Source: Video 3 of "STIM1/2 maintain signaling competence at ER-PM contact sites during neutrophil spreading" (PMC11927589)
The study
The authors record calcium, cell shape and actin in mouse bone marrow neutrophils as they settle and spread on a coated surface, and test what the ER proteins Stim1 and Stim2 do in this.

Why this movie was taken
It is the control recording, from a Cebpa-cre;Salsa6f mouse with Stim1 and Stim2 intact, to be compared with a matching recording of cells lacking both. Myeloid cells express the calcium sensor Salsa6f: GCaMP6f (green, brighter when calcium rises) joined to tdTomato (red, calcium-insensitive reference). The two colours are overlaid in one panel. The cells were plated on poly-L-lysine, a weakly adhesive coating. Other myeloid cells may also be red; the paper identifies neutrophils by later Ly6G staining, not shown here. Widefield epifluorescence, 60x, one frame per second; printed clock (min:s) from 00:00 to 06:00. The last frame is labelled "Tg" (thapsigargin, a blocker of the ER calcium pump); its exact time of addition is not stated. Horizontal scale bar 20 µm.

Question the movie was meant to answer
How does calcium behave over time in individual adhering cells, without external stimulus and after a drug is added?

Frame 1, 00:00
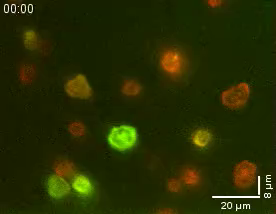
These are mouse bone marrow myeloid cells, probably mostly neutrophils, settling on poly-L-lysine, which holds them mainly by charge rather than by engaging a specific integrin ligand. Resting leukocytes keep cytosolic calcium near 100 nM by pumping it out of the cell and, through SERCA, into the ER. Known from other work, store release through IP3 receptors lowers ER calcium; Stim1 and Stim2 sense that loss and open Orai channels in the plasma membrane, so entry sustains the signal and refills the store. Both Stims are intact here, so the recording asks what calcium each cell generates without added agonist, and later what happens when thapsigargin blocks SERCA and the ER leaks empty.

At the outset the cells are not in step. Most sit near rest, with tdTomato dominating GCaMP6f, while one central cell and two touching neighbours have high calcium and a few others are intermediate. Because tdTomato travels with the sensor, this difference reflects calcium rather than expression alone. The contacting third cell remains low, so calcium is set largely cell by cell. Some cells are broad or angular, suggesting spreading has begun, yet several of these are low in calcium. One frame cannot separate a brief spike from a sustained rise, or from a damaged cell.

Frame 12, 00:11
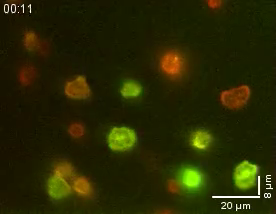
These cells are firing brief, repeated calcium spikes with no agonist added, each on its own schedule. The small cell above the central one goes from rest to strong GCaMP6f signal within 2 s, is near rest by 00:06 to 00:09, and is rising again at 00:11. The angular cell peaks near 00:04 and returns to rest over about 5 s. The central cell dips and recovers while staying high, so its rises may overlap. Two lower-right cells are just switching on, while several others stay silent.

A fast rise and slower fall fit a burst of store release, channel entry or both, followed by clearance through SERCA and plasma-membrane pumps; the sensor's own off-rate also slows the apparent fall. Stim-Orai entry probably helps refill stores, but this recording alone cannot show it. Full recovery argues against damage in these spiking cells. The low calcium noted earlier in the angular and the broad lower-right cell was only a pause between spikes or before one. Large shape changes do not accompany the spikes.

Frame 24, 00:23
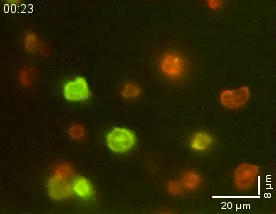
Individual cells are settling into different calcium rhythms. The angular cell fires around 00:13 and again at 00:22 to 00:23, having peaked near 00:04, so it cycles about every 9 s, with recovery to near rest in between. The small cell above the central one spikes again at 00:17, only about 6 s after its previous rise. Such recurrence suggests that stores empty only partly or refill quickly, and that the pause reflects refilling plus recovery of the release channels. Stim-Orai entry could support this, but that is not tested here.

The two lower-right cells clear their spikes by about 00:17 and then stay quiet. The central cell instead holds high calcium for the whole interval, probably because entry or continued release balances pumping, though impaired clearance is possible.

In the contacting trio, one cell fires at 00:23 while its neighbours stay lower, strengthening the case for cell-autonomous triggers. The kidney-shaped cell remains silent despite being spread, so a spread shape does not require ongoing spiking.

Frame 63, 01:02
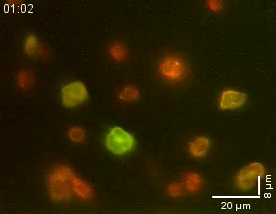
These cells keep switching between quiet and active periods, and spiking is recruited late in some of them while others fall silent. The kidney-shaped cell, silent until now, becomes squarer by 00:42, then shows moderate GCaMP6f rises from 00:49 and again by 01:01, with a fall between. The broad lower-right cell fires at 00:52, its first rise since 00:11, and has largely cleared by 00:58. The small cell above the central one does the opposite, giving a last spike at 00:26 and then staying near rest. In the kidney-shaped cell, reshaping precedes calcium, so membrane or cytoskeletal tension might help trigger release, but one cell cannot establish that.

The central cell falls clearly at 00:49 and is high again by 00:56. This weakens the earlier idea of impaired clearance: its pumps can lower calcium, and its plateau is probably closely spaced or fused release and entry events. The angular cell continues to cycle about every 9 s.

In the trio, the right cell has recovered by 00:30 and the upper one is raised at 00:36, too late for a fast wave between them. A new cell settles into focus from 00:42 with low calcium, so landing does not necessarily provoke an immediate sustained rise.

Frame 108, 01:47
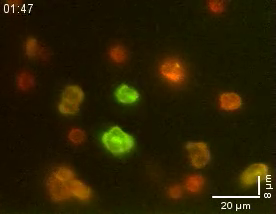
These cells continue to spike independently, and several change shape while they do. The angular cell peaks about every 9 s, at 01:07, 01:16, 01:26 and 01:35, while it elongates into two lobes with a waist by 01:47; its later peaks are smaller than those before. The cell right of centre rises repeatedly between 01:10 and 01:22 and again at 01:29 and 01:38, and over the same time broadens and grows a corner. Calcium might act here through myosin or actin-severing proteins such as gelsolin, but two cells show only coincidence in time. The formerly kidney-shaped cell, quiet since about 01:05, fires at 01:25 and 01:37 while becoming rounder and more compact, so its reshaping now accompanies spiking instead of preceding it.

In the trio, the right cell fires very strongly at 01:40 and is almost recovered by 01:47, while its neighbours stay low, so its pumps clear even a large load within seconds. The small cell above the central one ends a silence of over a minute at 01:36 to 01:37 and stays high through 01:47 with only a partial dip, fitting fused releases or continuing entry. The central cell dips at 01:40 and rebounds, again fitting repeated release and entry on a raised baseline.

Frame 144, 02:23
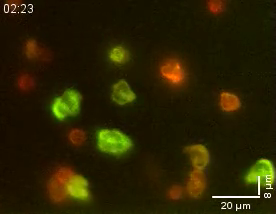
Two round cells now produce very large calcium rises, and both change as they do. The cell below the cornered one, silent since about 00:30, floods with GCaMP6f signal at 02:11 while becoming longer and touching that neighbour, then is nearly recovered by 02:23 with a clear outline. The small round cell at the upper centre, silent since it settled, peaks at 02:17 and is about half recovered by 02:23, also with a sharper edge. They are probably flattening onto the coating, which also brings them into focus. Full stores may explain the size of these rises, but whether contact triggers release or calcium drives flattening is unresolved at this sampling.

The cornered cell stays low for several seconds during its neighbour's surge and next peaks at 02:19, so contact does not spread the signal immediately. In the trio, only the right cell cycles. The small cell above the central one falls by 01:53 and rises at 01:59, favouring closely spaced spikes, and becomes triangular. The two-lobed, formerly angular, cell rises strongly by 02:23 as its cleft deepens, while several cells remain silent.

At 02:06 five cells, including the triangular and formerly kidney-shaped ones, raise calcium in the same second. With this many cells firing every 9 to 14 s, such a coincidence could arise by chance, and they soon drift apart again.

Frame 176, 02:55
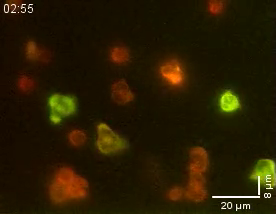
The central cell's calcium plateau is now opening into separate rises, so its pumps are gaining on release and entry between bursts. It falls by 02:34, is high again at 02:39 to 02:44, then drops by 02:55 to its lowest level in this interval. Meanwhile it draws out a tapered corner that persists through the fall, so the shape outlasts the calcium change.

The two-lobed cell closes its cleft and becomes squarer as calcium declines, then pushes out a small knob at 02:50, near its calcium minimum, before the rise at 02:55. That protrusion therefore did not need a simultaneous calcium peak, though local actin growth or a bleb is only a guess.

Clearance differs too: the trio's right cell clears its last rise within about 5 s, from 02:39 to 02:44, whereas the triangular cell declines over about 20 s, probably with continuing entry or small releases. The small upper-centre cell needs about 15 s from its peak to reach rest, by 02:32, and is then round and soft-edged again, so my earlier suggestion that it was flattening now looks doubtful. The cornered cell, which had fired about every 9 s, stays nearly silent from 02:26, and its lower neighbour fires again at 02:25; whether their contact matters is unclear.

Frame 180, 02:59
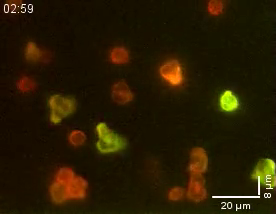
The central cell starts another calcium rise, and this time a shape change may follow it. From its trough at 02:55 it is clearly higher by 02:56 and stays up through 02:59, so the gap between bursts was short, fitting renewed release with entry probably holding the level up. Its tapered corner appears pinched off from the body by a notch at 02:59, some 3 s after the rise. Calcium-driven myosin contraction could do this, but the whole field sharpens in that same frame, so refocusing may simply have exposed an existing neck.

The two-lobed cell does the opposite, clearing most of its rise within about 4 s while keeping its knob. That persistence argues against a protrusion needing sustained high calcium. The knob still looks richer in GCaMP6f than the body at 02:58, perhaps from slower local clearance.

The small cell at the far right stays high, while the trio and round cells remain low, so these changes are still not coordinated between cells.

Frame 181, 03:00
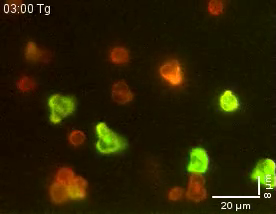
Thapsigargin's label first appears here, and several cells raise calcium in the same second, but this is probably not yet store emptying. With SERCA blocked, cytosolic calcium usually climbs over tens of seconds as the ER leaks. Here the upper cell of the lower-right stack, nearly silent since 02:26, goes from near rest to intense GCaMP6f signal within one frame, as fast as earlier spontaneous spikes. The knobbed two-lobed cell, almost recovered at 02:59, fires again; the central and right-edge cells, already raised, climb further. Five cells also rose within one second at 02:06, before the drug, so this near-synchrony may be chance. A mechanical response to fluid addition is possible too.

The round cells stay low, as does the cell touching the stack's bright one, so any trigger acts only on some cells. In the trio, the right cell's rise is confined to its lower part, possibly release caught before it spreads. If SERCA is blocked, later rises should decay more slowly or become sustained through Stim-Orai entry.

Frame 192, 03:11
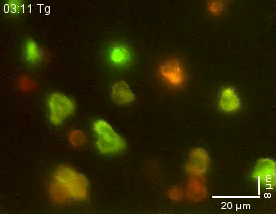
Thapsigargin is probably beginning to take hold, because calcium rises are now recruiting quiet cells and then clearing slowly. The round upper-centre cell jumps from rest to intense GCaMP6f signal between 03:05 and 03:06. The cell beneath it rises moderately, and the one near the left edge, already climbing at 03:04, becomes strong. All three remain high at 03:11; the round cell has lost almost nothing about 5 s after its peak, whereas its earlier surge had lost over a third by then. Such abrupt onsets suggest release events, with weakened SERCA uptake or Stim-Orai entry then holding calcium up; five seconds cannot exclude long spontaneous rises, and the near-saturated signal may hide the start of a fall.

The stack's upper cell clears most of its spike by 03:04, so its SERCA was still working or plasma-membrane pumps sufficed, but its calcium then creeps up again, more like a leak. In the trio, the right cell's partial rise fills the cell by 03:01, supporting spreading release, and the upper cell joins by 03:09 to 03:11. A few cells remain low, so the response is still staggered.

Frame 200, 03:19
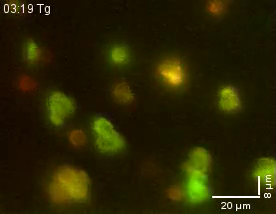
Calcium now follows two courses that fit SERCA block taking hold: quiet cells are still being recruited, while earlier responders decline slowly. The stack's lower cell, silent at 03:12, is intense by 03:14 to 03:15 and stays high through 03:19, whereas its upper neighbour's spike at 03:00 largely cleared in about 4 s. That onset is too fast for simple leak, so it is probably a release burst, prolonged by lost ER uptake or Stim-Orai entry. The upper cell stays moderately raised, though some of its added signal may be its neighbour's glow.

The round upper-centre cell fades over about 8 s but remains above rest; clearance is slowed rather than lost, and plasma-membrane pumps probably do much of it. The central and two-lobed cells hold broad plateaus, suggesting continuing entry. The tdTomato-rich cell right of the round one rises gradually from about 03:09, more like ER leak. The small round cell beside the two-lobed one creeps up in the same way, if much less, as does the cell at the upper edge. The lower of the two left-edge cells remains low.

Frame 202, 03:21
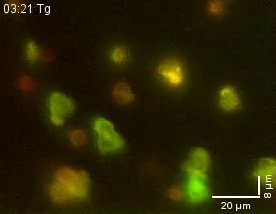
These cells are still clearing calcium at different rates, so plasma-membrane pumps can probably lower it even where SERCA is failing. The round upper-centre cell drops further, its GCaMP6f signal now close to balance with tdTomato about 15 s after its surge; its earlier surge, before the drug, had reached rest in that time. That supports slowed rather than lost clearance. The cell beneath it and the upper member of the trio also fall slightly, while the trio's right cell stays moderately raised.

The stack's lower cell remains intense for at least 7 s after its onset, and the central and two-lobed cells hold their plateaus, so release or Stim-Orai entry probably still balances extrusion there. The tdTomato-rich cell right of the round one edges upward, continuing its leak-like course. The small round cell beside the two-lobed one keeps its slight rise, while the lower left-edge cell has still barely responded.

No shape change is convincing: the field loses focus at 03:20, and the same outlines return a second later.

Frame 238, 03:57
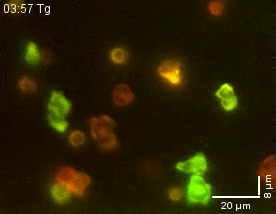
Thapsigargin now probably dominates these cells: calcium mostly drifts over tens of seconds instead of obviously spiking, and cells diverge rather than converge. The stack's lower cell has stayed intense for over 40 s, while its upper neighbour, the two-lobed cell and the small far-right cell climb gradually. The upper left-edge cell, which had partly cleared, climbs again from about 03:31, and its lower neighbour begins its first rise. This fits ER leak with Stim-Orai entry outpacing extrusion, though the recording cannot separate the two.

The central cell does the reverse, sliding from its plateau to near rest mainly between 03:33 and 03:51. The right-edge cell is low by 03:45, and the tdTomato-rich cell also declines. Orai may be inactivating, but entry need not have stopped: in other cells given thapsigargin, plasma-membrane pumps return bulk calcium to near rest while store-operated channels stay open (PMC11234650).

Shape changes accompany both courses. The stack's upper cell draws out a pointed process and the far-right cell gains a waist and corner as calcium rises, whereas the central cell becomes lobed as calcium falls. Reshaping therefore does not require rising calcium, although it may follow an earlier elevation.

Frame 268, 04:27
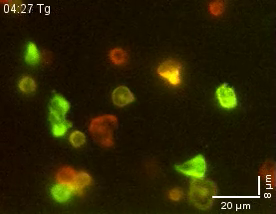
Thapsigargin continues to pull the cells apart: several cells climb slowly, while one of the most intense calcium elevations collapses. The stack's lower cell, intense until about 04:07, loses more than half of its GCaMP6f signal by 04:27. It becomes broader and fainter, so plasma-membrane pumps probably overtake entry as its store runs down and Orai inactivates, although thinning as it spreads, or sensor loss from a damaged cell, could add to the dimming.

The cell above the central one, the small round cell beside the two-lobed one, the left-edge cell below the strong one and the trio's third cell all climb gradually without a visible spike, fitting ER leak plus Stim-Orai entry. For the cell above the central one this is a second rise, since it had surged at 03:06 and recovered by about 03:35. The tdTomato-rich cell also turns upward again from about 04:10. The round upper-centre cell returns near rest, and the central cell stays low as its lobes merge into a kidney shape.

Calcium level still does not dictate form: with calcium high, the far-right cell loses its waist and rounds up, whereas the stack's upper cell sharpens into a triangle and the two-lobed cell narrows.

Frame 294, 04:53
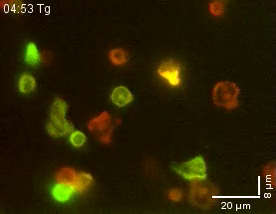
Under SERCA block many of these cells are running through slow calcium rises and falls, offset from one another in time. The far-right cell drops from intense GCaMP6f signal to near rest, mostly between 04:31 and 04:49. The two-lobed cell and the stack's upper cell decline more gradually, while the stack's lower cell settles close to rest. Since tdTomato remains as GCaMP6f falls, plasma-membrane pumps are probably overtaking a reduced store leak and Stim-Orai entry; this makes the sensor loss or thinning I raised for the stack's lower cell unlikely as the main cause.

The late responders are still climbing without spikes: the small round cell beside the two-lobed one, the cell above the central one, the left-edge cell and the trio's third cell.

The far-right cell broadens and the two-lobed cell's rounded lower end flattens as calcium falls, so spreading may follow a long elevation. Yet the central cell, low throughout, becomes ragged and lobed again, so reshaping can continue near resting calcium.

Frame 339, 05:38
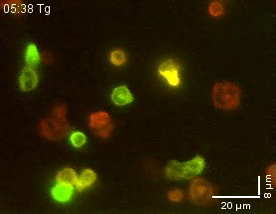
More cells now raise calcium a second time under thapsigargin, as the cell above the central one did earlier. The stack's upper cell declines until about 05:16, then regains GCaMP6f signal through 05:38. The round upper-centre cell, near rest earlier, climbs from about 04:53 and holds a moderate level from 05:04. With SERCA blocked, stores should refill poorly, so renewed Orai entry or weaker extrusion is more likely than a fresh large release; residual stores or incomplete block remain possible. In the trio, the upper and right cells also rise gradually while the third stays intense.

The two-lobed cell does the opposite, reaching rest by about 05:16 with tdTomato still visible, so its plasma-membrane pumps still clear calcium.

The stack's upper cell rounds from a triangle into a bean, beginning as calcium falls and continuing as it recovers. The central cell compacts and the far-right cell smooths its ragged edge, both near resting calcium, so remodelling again needs no concurrent elevation.

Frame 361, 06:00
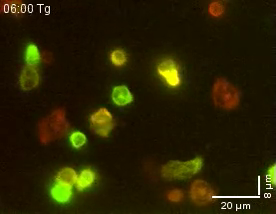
Second calcium rises keep arising cell by cell under SERCA block. The central cell, near rest since about 03:51, regains GCaMP6f signal steadily from 05:45 to 06:00 without a spike, fitting renewed Stim-Orai entry or weaker extrusion. The right-edge cell, low since 03:45, rises faster, from low at 05:45 to strong by 05:53. That speed leaves room for residual store release, so thapsigargin may not have abolished all bursts. The trio's right cell climbs further, whereas the stack's upper cell and the lower left-edge cell decline.

The central cell draws out an upper corner by 05:42, before most of its rise. The two-lobed cell fills its cleft and becomes angular, and the far-right cell grows a pointed end, both near resting calcium. Actin remodelling therefore needs no concurrent global elevation.

By the end, brief asynchronous spikes have largely given way to slower, sustained or recurrent rises that remain unsynchronised. Stim dependence must come from the matching knockout recording.

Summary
These myeloid cells, probably mostly neutrophils, generate calcium signals without added agonist. From 00:00 to 02:59 many fire brief, asynchronous spikes: GCaMP6f rises within about 1–2 s and falls over seconds, while tdTomato remains as reference. Several repeat about every 9–13 s, the angular (later two-lobed) cell most regularly at 9 s; the central cell fuses bursts into a plateau, and some stay silent. Known from other work, ER release starts such signals, Stim-Orai entry sustains them, and SERCA and plasma-membrane pumps end them; in neutrophil-like cells, spontaneous oscillations are impaired without PLCγ2 (PMC12354650).

The thapsigargin label appears at 03:00. Several cells spike almost at once, perhaps by chance, since five did so at 02:06, or from fluid addition. Quiet cells join from 03:04, and by 03:57 most changes are slow, fitting ER leak plus entry. Cells then diverge: the central cell is near rest by 03:51, the far-right cell by 04:49 and the two-lobed cell by 05:16, whereas others climb until late. Second rises follow cell by cell from about 03:31 to the end. Cells reshape throughout, at both high and low calcium.

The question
The movie answers this partly. Without added stimulus, individual cells show unsynchronised, usually brief and often repeated rises (00:00–02:59), with some cells silent; 01:47 shows strongly active cells beside quiet ones. After thapsigargin, rises become slower and longer, and recruit previously silent cells (03:57, 06:00), but with no uniform plateau: several cells recover, some rise again, and the cell at the upper edge shows only a small rise, from about 03:08, that has mostly faded by 03:57.

It does not fix the time of drug addition, separate ER leak from Orai entry, or identify neutrophils. There is no vehicle control, and poly-L-lysine contact may itself be a stimulus. In the matching recording of cells lacking both Stims, no tracked cell spiked before the drug and only a few rose after it, gradually; in another, spikes stopped within seconds of the PLC inhibitor U73122. One field each suggests that spiking needs the Stims and PLC, but more fields are needed to establish it.

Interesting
1. Small round cells that were nearly silent before the drug, such as the one beside the two-lobed cell, climb slowly and are still high at 06:00, while the spread two-lobed and far-right cells have already recovered. Spreading or earlier spiking might speed store loss or extrusion. Confidence is low, because the cell above the central one spiked earlier yet is also high late. Test: ratio traces from many cells against spread area, with Ly6G staining.

2. Second rises under thapsigargin (upper left-edge cell from 03:31; central cell, 05:45–06:00; right-edge cell, by 05:53) could mean renewed entry, weaker extrusion or residual stores. I am confident of the rises, not the cause. Test: remove external calcium or block Orai, with an ER calcium sensor.

3. Reshaping continues near resting calcium (central cell, 04:53; far-right cell, 06:00), so actin remodelling may need only local or earlier calcium. I am fairly sure global calcium is not needed concurrently. Test: chelate calcium while imaging actin with membrane-targeted GCaMP.

